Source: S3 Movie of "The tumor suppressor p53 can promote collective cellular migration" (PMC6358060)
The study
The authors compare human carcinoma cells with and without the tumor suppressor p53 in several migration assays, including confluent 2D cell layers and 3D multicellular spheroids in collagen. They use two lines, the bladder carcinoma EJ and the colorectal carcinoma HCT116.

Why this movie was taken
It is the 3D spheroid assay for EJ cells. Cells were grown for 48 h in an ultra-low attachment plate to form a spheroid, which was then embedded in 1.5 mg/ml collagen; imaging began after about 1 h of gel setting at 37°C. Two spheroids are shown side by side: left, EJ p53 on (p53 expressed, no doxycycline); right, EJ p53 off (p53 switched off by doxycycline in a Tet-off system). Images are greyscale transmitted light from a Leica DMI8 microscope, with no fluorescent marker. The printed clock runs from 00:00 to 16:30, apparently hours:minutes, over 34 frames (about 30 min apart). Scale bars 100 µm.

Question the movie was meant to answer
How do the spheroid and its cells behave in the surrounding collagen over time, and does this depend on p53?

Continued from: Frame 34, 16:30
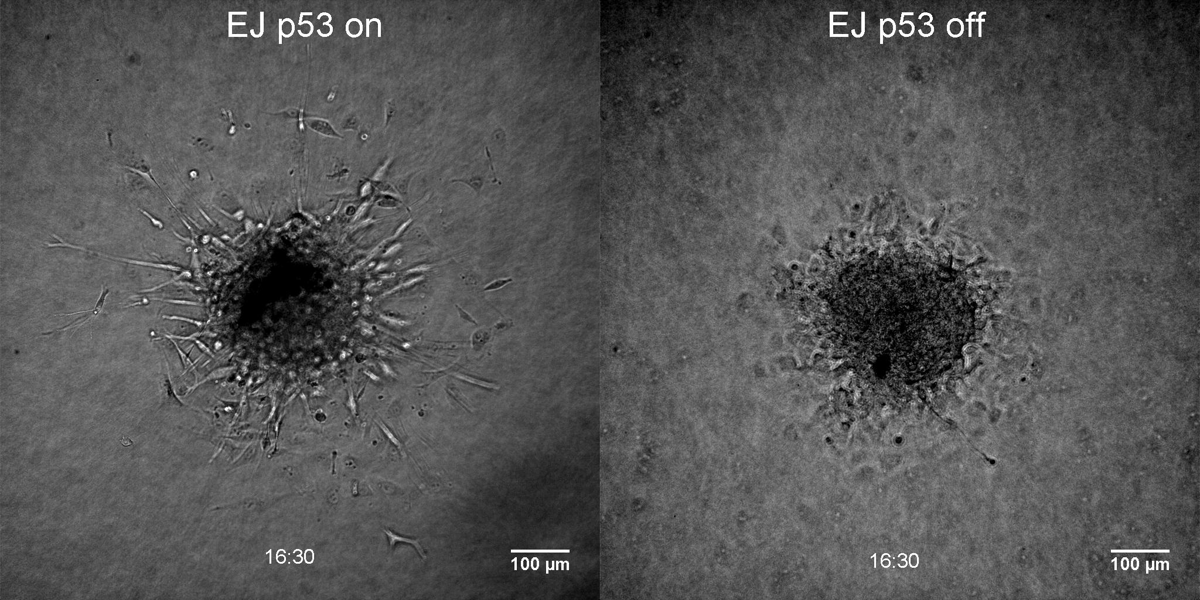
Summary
Carcinoma cells leave a spheroid when protrusion, integrin grip and actomyosin traction on collagen outweigh the adhesion holding neighbours together. The p53-expressing rim cells already had processes at 00:00 and formed an interlinked fringe by 01:30. Thin lamella-like sheets followed at 03:00, then separated into stellate and spindle cells by 05:30. From 08:00 to 16:30 these cells dispersed individually, some stretched into long tails, and a thread whose freed end recoiled around 14:00 suggests late rear release. By 15:00-16:00 the farthest were about 320-390 µm from the core.

The p53-off spheroid stayed sealed and rounded up until about 01:30, with only small spikes. Its outgrowth became widespread by 05:30 and reached about 70 µm at 08:00 and 100 µm at 10:30. It then filled in as a crowded, partly cohesive apron while faint cells outside the focal plane kept advancing, to about 150 µm at 13:00 and, for a few, about 200 µm by the end. Its core widened only modestly, and its border loosened from about 12:00, so mobilisation was mostly at the surface. Adhesion, traction and matrix remodelling are inferred here, since none was labelled.

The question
Partly. In this pair, the p53-expressing cells leave earlier, travel farther and scatter mostly as single cells, whereas the p53-off cells emerge later and mostly stay crowded near the core. The contrast is plain at 01:30, 08:00, 13:00 and 16:30. p53 loss did not block protrusion or outgrowth, and here it did not increase dispersal. The companion HCT116 movie points the same way: p53+/+ cells scatter singly, while the p53-/- spheroid still keeps a sealed margin with spikes at 09:10.

This movie alone cannot show that p53 causes the difference. There is one spheroid per condition, the margins already differed at 00:00, and only one received doxycycline. The HCT116 pair is labelled by p53 genotype, which makes a drug effect alone less likely, but it too is a single pair. A single focal plane cannot separate 3D invasion from spreading on a surface, and leaves many p53-off cells blurred.

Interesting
1. The p53-expressing cells remain highly motile although p53 can induce arrest and senescence in EJ cells (PMC2864751). In the companion confluent layer, p53-off cells become more densely packed over 48 h while p53-expressing cells do not, which fits restrained growth. Arrest and migration may be separable, or the escaping cells may express little p53. Motility is certain, arrest status in these cells unknown. Test: a p53 or p21 reporter with EdU, tracked per cell.

2. The p53-off spheroid starts late, its margin still sealed at 01:30. Stronger adhesion or cortical tension could delay release, but doxycycline can itself lower matrix metalloproteinase activity and invasion, as in endometriotic cells (PMC6462312). The delay is clear, the cause uncertain. Test: doxycycline on EJ cells lacking the p53 construct, p53 knockout without drug, cadherin staining and collagen-cleavage probes.

3. Dark round bodies in the p53-off fringe (08:00) break into beads or scatter later, suggesting that some leaving cells die, perhaps after losing attachment. A p53-expressing spindle also shrinks to a granular remnant at 15:30, so this need not depend on p53. Confidence is low to moderate, because debris and mitosis are hard to exclude. Test: live caspase-3/7 and membrane-integrity dyes with a histone reporter, in both conditions.

